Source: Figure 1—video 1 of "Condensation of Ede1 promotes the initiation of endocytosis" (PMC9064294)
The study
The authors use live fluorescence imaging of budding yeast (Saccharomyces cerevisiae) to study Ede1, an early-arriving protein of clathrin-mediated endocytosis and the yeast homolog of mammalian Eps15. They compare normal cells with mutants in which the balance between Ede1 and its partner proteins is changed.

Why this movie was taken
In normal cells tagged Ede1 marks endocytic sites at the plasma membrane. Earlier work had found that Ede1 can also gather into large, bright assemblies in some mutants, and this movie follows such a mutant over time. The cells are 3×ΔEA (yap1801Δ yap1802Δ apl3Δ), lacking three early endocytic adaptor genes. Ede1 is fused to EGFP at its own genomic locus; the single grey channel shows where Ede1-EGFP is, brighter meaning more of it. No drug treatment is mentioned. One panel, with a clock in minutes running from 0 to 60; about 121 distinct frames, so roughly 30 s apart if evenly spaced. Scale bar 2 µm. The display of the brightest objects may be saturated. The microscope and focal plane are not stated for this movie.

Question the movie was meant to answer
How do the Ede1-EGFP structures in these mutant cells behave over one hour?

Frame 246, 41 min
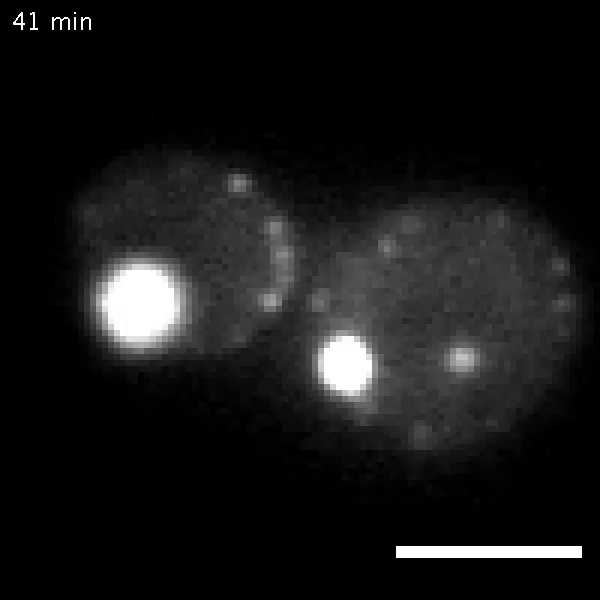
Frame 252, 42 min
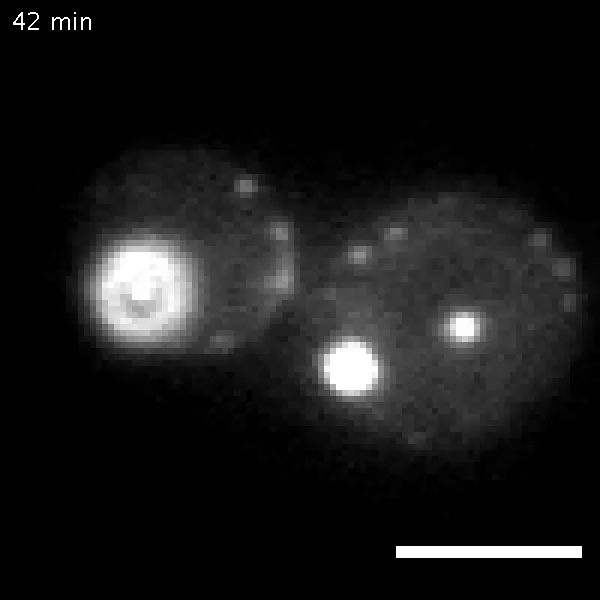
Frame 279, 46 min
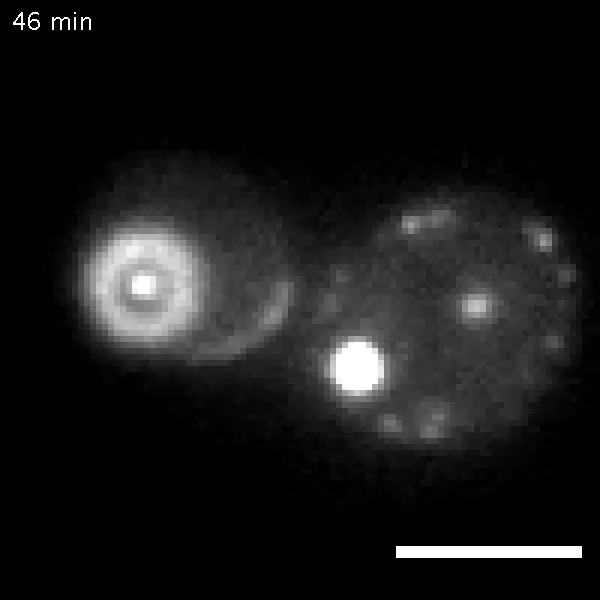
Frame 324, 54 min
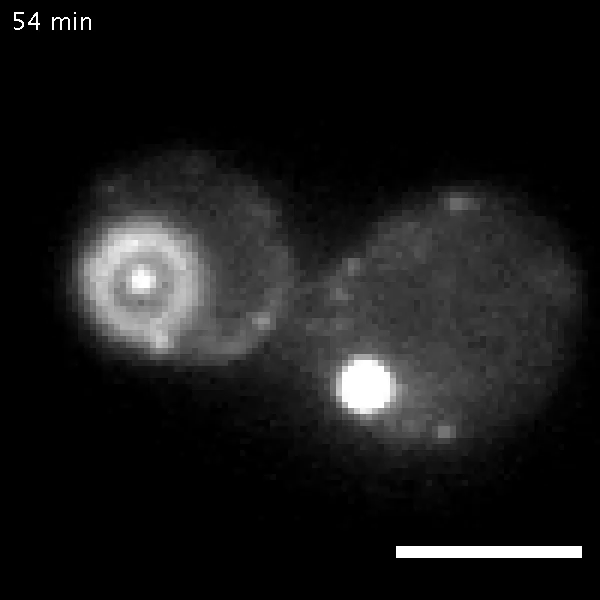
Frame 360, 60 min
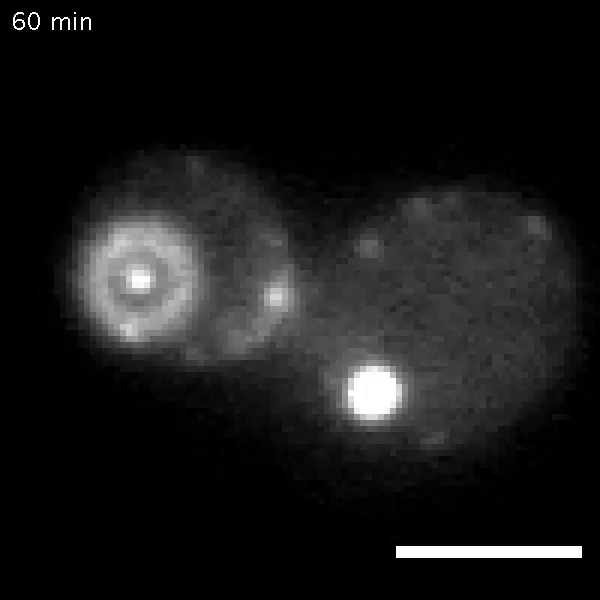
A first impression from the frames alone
The roaming small assembly disappears as the large body gains a lobe on the same side. Seen: the compact interior focus is still present, broad and dim, at 51 min. At 53 min it is gone and the large body is stretched toward the cell interior, and by 54 min the body is round again. Inference: a small condensate drifts slowly, then coalesces with the large one and relaxes in under a minute, as a liquid would. Contact was not caught, the assembly was already losing sharpness, and its disappearance could be defocus or dispersal.

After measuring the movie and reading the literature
Small protein droplet meets big one; merging unproven
In one mutant yeast cell, a small wandering blob of the endocytic protein Ede1 reached a much larger blob in projection, but a second bump showed again beside the large one minutes later, so this single-plane movie shows a meeting and neither proves nor excludes a merger.

The tests that would settle this cannot be run: the movie has one plane, a saturated core, 30 s sampling and one channel. One contrast test also came out against a persistent second body (p=0.37). What follows is one event in one cell.

Ede1 in these adaptor-deleted cells forms long-lived droplets besides normal endocytic patches. The first reader saw a small roaming droplet vanish while the large droplet grew a lobe, and proposed that they fused like liquids and relaxed within a minute.

The meeting is real in projection. The small droplet is followed to 0.97 um from the large one at 52.5 min, wider and dimmer, as if leaving focus. At 53 min it is gone and a second component of about its brightness lies 0.37 um from the large droplet's centre. No free interior body is seen in 14 of 14 later images.

The relaxation is not shown. The droplet looks round by 54 min, but with gain a faint shoulder remains on the same side in several images. At 57.5 min it is clearly two-lobed, with the greatest elongation of all 121 images. A split droplet in the same strain rounds up in about 2-4 s and the published fusion takes under 10 s, so a single prompt fusion does not explain that later lobe.

Persistence is itself uncertain. A same-side component is found in 10 of 14 later images against 4 of 22 earlier ones when broad fits are allowed, but in 3 of 14 against 0 of 22 when only compact ones are. Elongation above 1.2 also occurs twice before the event and once on the other side after it. The large droplet's flux shows no clear gain, which saturation makes weak evidence.

I hold three readings open: side by side for minutes (about 0.4), prompt fusion followed by a separate fission (0.3), and overlap at different depths (0.2), with local patches less likely (0.1). The widefield microscope and the focus or tilt change near 40 min keep the depth reading alive. Cause and mechanism are untested.

The source paper already reports apparent fusion and fission of these condensates in Figure 1C and Figure 4C. Figure 1 supplement 1, Figure 3 and the author response images add nothing on this event. It is an ambiguous example of a published behaviour. Rapid unsaturated z-stacks with Abp1 in a second channel would decide it.

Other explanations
1. Prompt coalescence at about 53 min, with f345 a separate brief fission (about 0.3). For: fusion and Abp1-associated fission are reported for these condensates; at f345 main plus second flux is about 25.9 thousand, near the earlier main flux; Figure 4 video 1 shows split and rejoin. Against: same-side component still at f321; no flux gain (weak). Untested: no Abp1 channel.

2. No contact, the small body lay at another depth (about 0.2). For: widefield optics, focus or tilt change from about 40 min, blurring before loss. Against: the lobe lies where the approach ends. One plane cannot separate this from the best explanation.

3. Cortical or neck patches make the later lobes (about 0.1). For: f61, f208 and f358 show comparable or larger elongation than f318, f358 on the other side. Against: the f345 lobe flux exceeds that of the small condensate, and f318 coincides with its loss.

4. Dissolution, autophagy or export: not excluded, does not explain the f318 lobe (under 0.05).

Spliced frames excluded: the triplet pattern holds throughout.

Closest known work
PMC9064294 (source paper, passages and figures opened): same protein, strain and class of event, apparent fusion and fission of Ede1 condensates. Left over here: one event in which a second lobe is seen again 4.5 min after the meeting; too ambiguous to count as new.
PMC10792233 (opened, passages only): Ede1 phase separation and END autophagy background; no droplet fusion passage was returned.
PMC4299599 and PMC13615978 (not opened, abstract openings only): Ede1 oligomers; Ent5 and Sla2 phase separation. Related topics only.

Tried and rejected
Tracking rows that locked on to the large body or neck were not used. One-sided wing fit was unstable. Two-component fit with limits 2.5, 3.5 and 5 px shows the persistence count depends on the limit; my earlier statement that pre-event components were scattered in angle was too strong, since several also lie at 29-59 degrees. Flux conservation inconclusive. Side contrast not significant. Two scripts failed and were rerun.

